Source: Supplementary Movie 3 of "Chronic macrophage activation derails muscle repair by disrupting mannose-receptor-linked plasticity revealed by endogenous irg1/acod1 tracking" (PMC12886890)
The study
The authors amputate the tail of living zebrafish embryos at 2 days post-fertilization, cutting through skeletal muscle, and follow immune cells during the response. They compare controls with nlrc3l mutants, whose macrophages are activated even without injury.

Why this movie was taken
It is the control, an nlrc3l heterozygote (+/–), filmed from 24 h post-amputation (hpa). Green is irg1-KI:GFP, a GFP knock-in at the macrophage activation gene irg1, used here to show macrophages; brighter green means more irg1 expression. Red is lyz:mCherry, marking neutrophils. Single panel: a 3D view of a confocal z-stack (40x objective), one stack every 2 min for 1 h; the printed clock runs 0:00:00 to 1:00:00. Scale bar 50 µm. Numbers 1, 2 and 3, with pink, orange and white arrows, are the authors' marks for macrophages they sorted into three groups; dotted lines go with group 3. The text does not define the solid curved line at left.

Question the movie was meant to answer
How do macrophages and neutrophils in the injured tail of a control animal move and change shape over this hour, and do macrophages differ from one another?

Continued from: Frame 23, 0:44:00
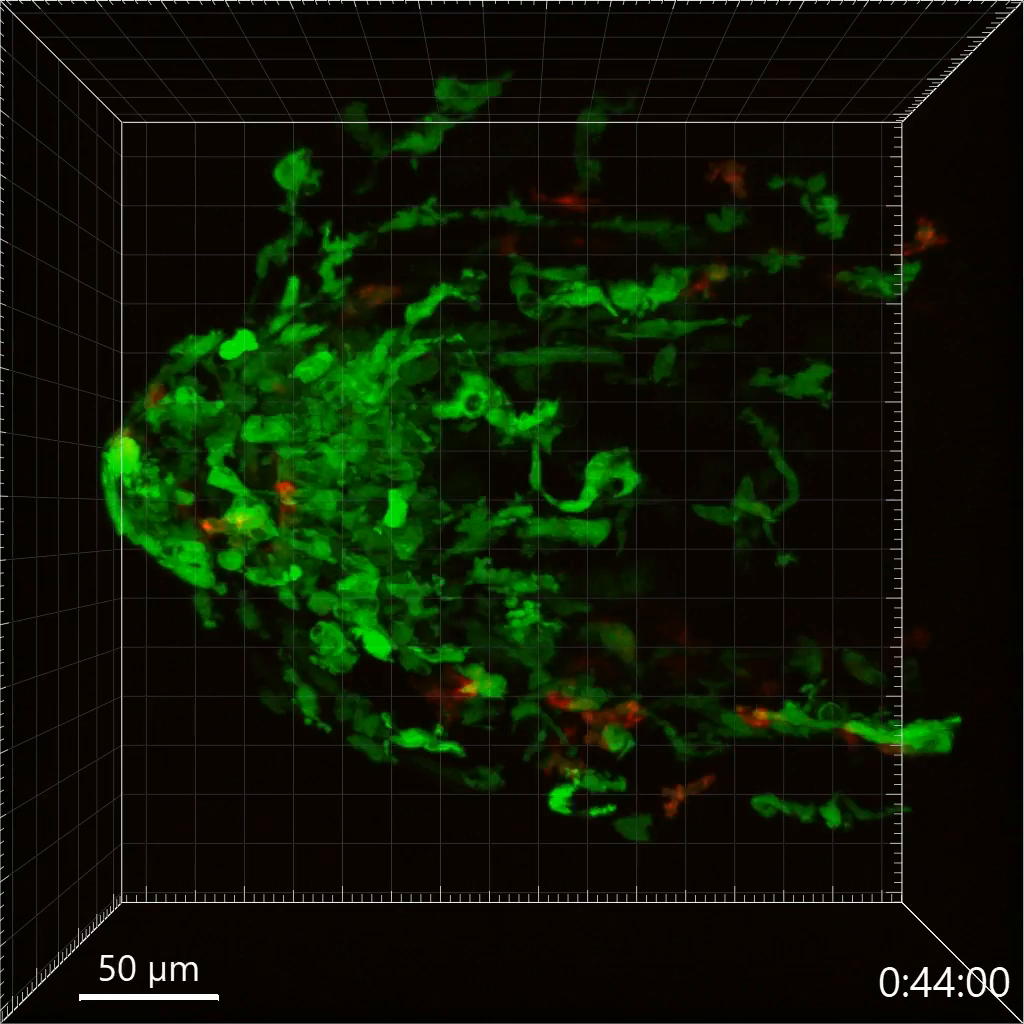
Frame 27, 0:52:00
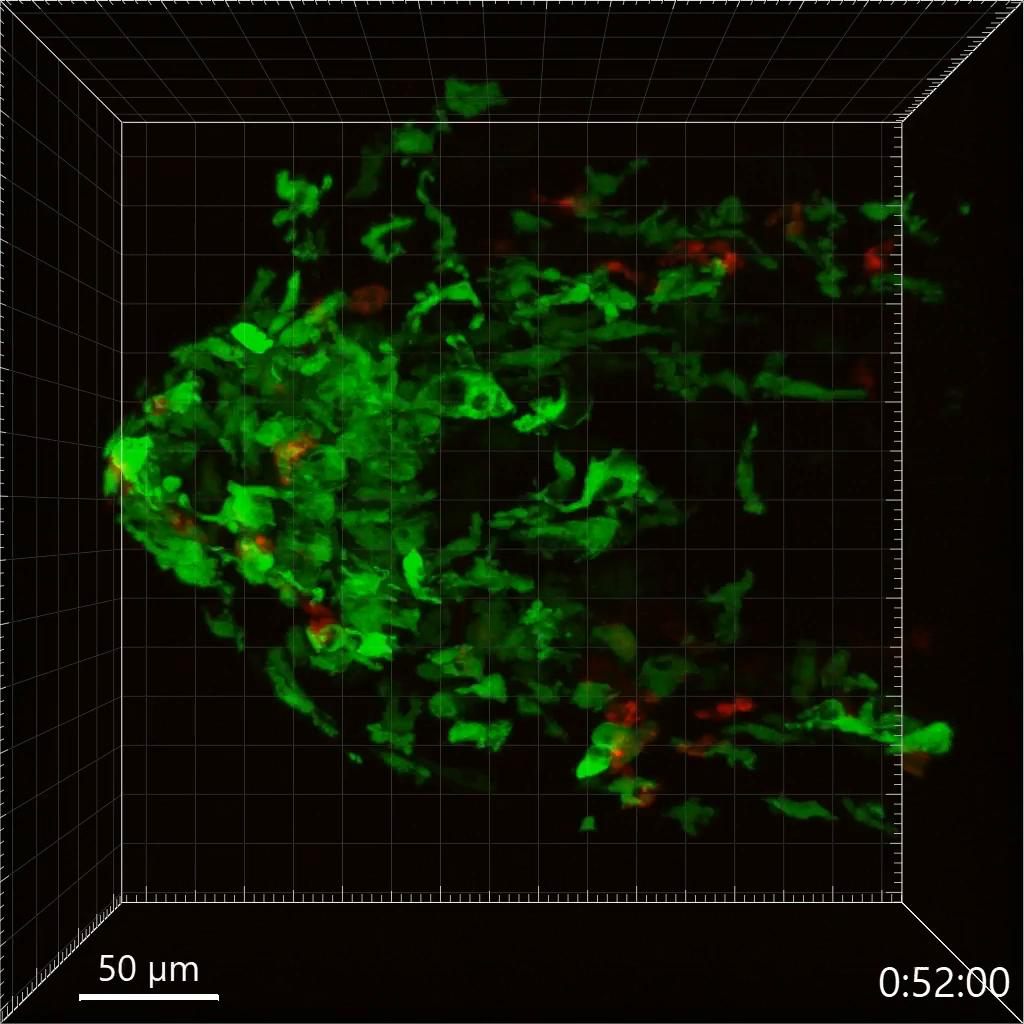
The neutrophil that had stopped against a rounded macrophage on the group 1 flank turns back toward the stump, probably redirected by wound or macrophage signals, so its trunkward trip was a brief detour. If it is one cell, it covers roughly 55 µm in eight minutes, passes a bright macrophage at 0:48–0:50 and reaches a rounded one with dim compartments.

Macrophages also travel. In the mid-trunk, a thin macrophage moves roughly 40 µm across the open tissue, passing another with which it had overlapped, at about 5 µm per minute, close to the neutrophil's pace. The bright macrophage that began beside group 1 finishes its crawl along the flank: it compacts and moves about 16 µm to lie against the macrophage at the former swarm site, where several neutrophils remain. Both may be answering the same local signal, though none is labelled. Neutrophils also bunch beside macrophages on the opposite flank by 0:52.

The hook macrophage withdraws its long tail between 0:46 and 0:50 while its body stays put, as in actomyosin-driven retraction. Its neighbour broadens but keeps its hole, now at least 32 minutes old, favouring a stable vacuole. The lobed stump macrophage rounds again by 0:46, then becomes oblong, so rounding is repeatable. Group 3 rows remain filled.

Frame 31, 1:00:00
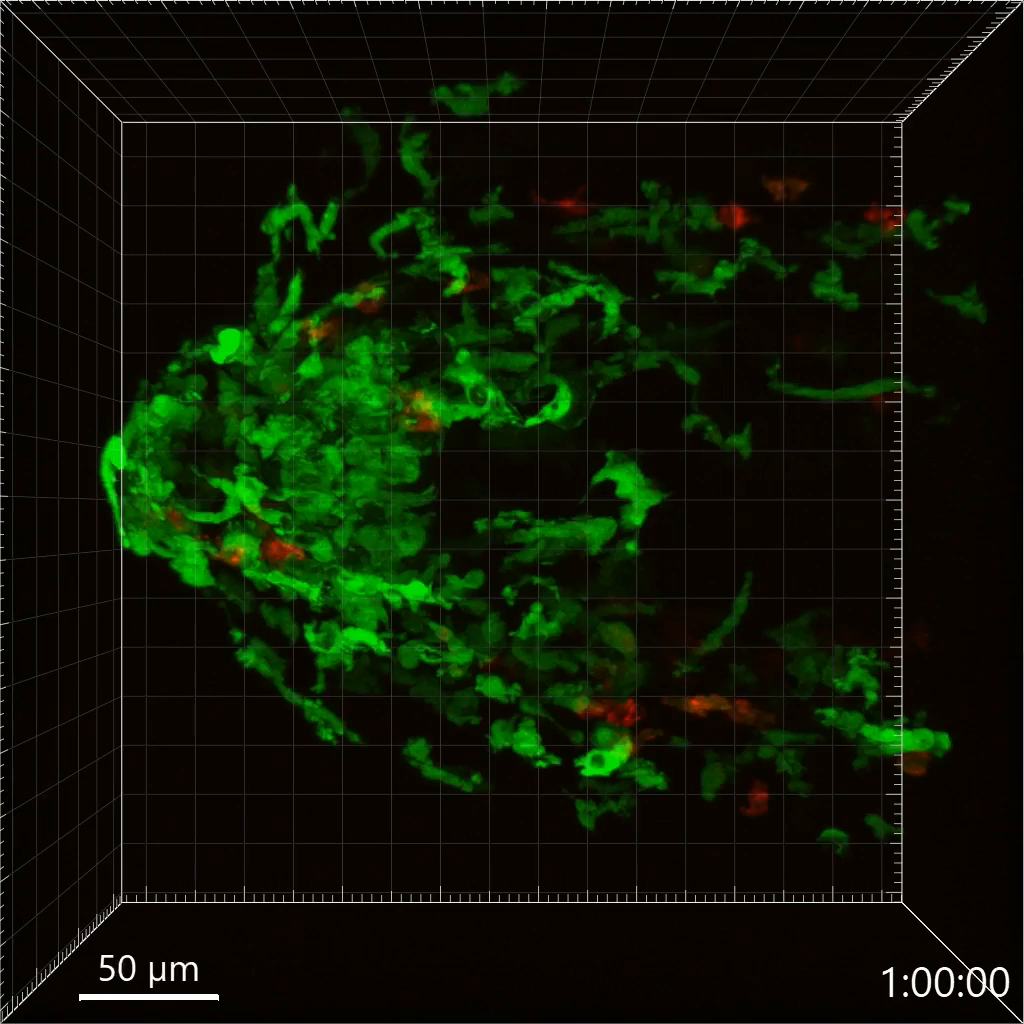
Neutrophils keep patrolling the stump in both directions, and their stops beside macrophages end without visible engulfment. One lyz-positive cell that had lain against stump macrophages stretches trunkward after 0:54, crosses the group 3 region and compacts beside the vacuolated macrophage by 1:00, roughly 45–50 µm away. This could be reverse migration or another detour. The neutrophil on the group 1 flank leaves its rounded macrophage and travels about 25–30 µm into the stump, while another appears to enter from the tip.

Macrophages keep to their separate habits. The thin mid-trunk macrophage moves another 20 µm or so, and a second flank macrophage draws out into a thin, bent strand. The bright group 1 traveller, by contrast, has stopped beside the flank macrophage it reached. At the tip, a rounded macrophage narrows to an oval against the wound margin, where a thin arc of macrophage signal was already present, probably other cells spread on the wound surface. The persistent vacuole is now at least 40 minutes old. Group 3 rows stay filled in this clear end view, supporting stable occupancy, though anchoring to damaged muscle remains inferred.

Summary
A day after the cut, the tail stump holds a dense population of irg1-expressing macrophages, with fewer neutrophils moving among them. The irg1 signal shows no clear overall rise or fall. From 0:00 to 1:00 stump macrophages mostly reshape near one place, several macrophages outside it travel, and neutrophils move in bursts and pause. The bright macrophage beside group 1 crawled about 50 µm trunkward along the flank, mostly between 0:28 and 0:52, and stopped against another macrophage. A thin mid-trunk macrophage ended about 70 µm from its start. By 0:28 an arch trunkward of the stump had come apart; one member crossed the tail axis by 25–30 µm, drew out a long tail by 0:44 and withdrew it by 0:50, while its vacuolated neighbour stayed put. In the stump, a bright macrophage repeatedly switched between angular, rounded and lobed forms. The group 3 region stayed filled. Neutrophils packed around a flank macrophage by 0:34 and loosened by 0:40, and individuals moved both toward and away from the wound. This looks like an established debris-clearing population with patrolling neutrophils, but debris is unlabelled and no engulfment was clearly seen.

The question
Largely answered for movement and shape. Neutrophils travel intermittently in both directions, at up to 7–8 µm per minute over several minutes, with contacts lasting from minutes to nearly half an hour. Macrophages do differ. Separate, irregular cells like those of group 1 travel tens of micrometres and constantly change their protrusions. Broad cells in the group 3 rows stay in place throughout, as expected of cells wrapped around or attached to muscle, which is unlabelled. Rounded cells are the least certain class: several round up and then stretch again, so roundness might partly be a state. The author marks disappear by 0:20, and projection depth, crowding and one corrupted, out-of-order frame (1:02) limit tracking inside the stump. The movie does not show what the three behaviours do for repair.

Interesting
Neutrophils briefly packed around one irg1-positive macrophage away from the cut (about 0:34–0:40), and the travelling group 1 macrophage later settled there. This could be a small swarm around a dying cell or debris. I am moderately sure of the gathering but not its cause. Blocking leukotriene B4 signalling, with a death reporter and 3D tracking, would test it.

Two macrophages kept a round hole about 8 µm across: the one trunkward of group 3 (0:16–1:00) and one in the distant flank cluster (about 0:06–0:54, faint at times, opened by 0:56). Each could be a slow-maturing phagosome, a fluid vacuole, or a cell wrapped around something unlabelled. I am confident that the first persists, fairly confident of the second, and unsure what they hold. Membrane, acidity and muscle labels would distinguish these.

A lyz signal stayed on or in bright margin macrophages near group 2 from 0:10 to 0:38, then left by 0:40. It could be a neutrophil probing or escaping a macrophage, or overlap in depth. I am fairly sure of the timing, but not that one cell is involved. Single optical sections and photoconverted neutrophils would test this.

A smooth, dim oval body with both irg1 and lyz signals on the group 1 flank shifted by under 20 µm before 0:28, then stayed nearly still to 1:00. It could be a macrophage holding neutrophil remains, a macrophage expressing lyz, overlap or autofluorescence. I am unsure of its identity; unlabelled siblings and single sections would help.

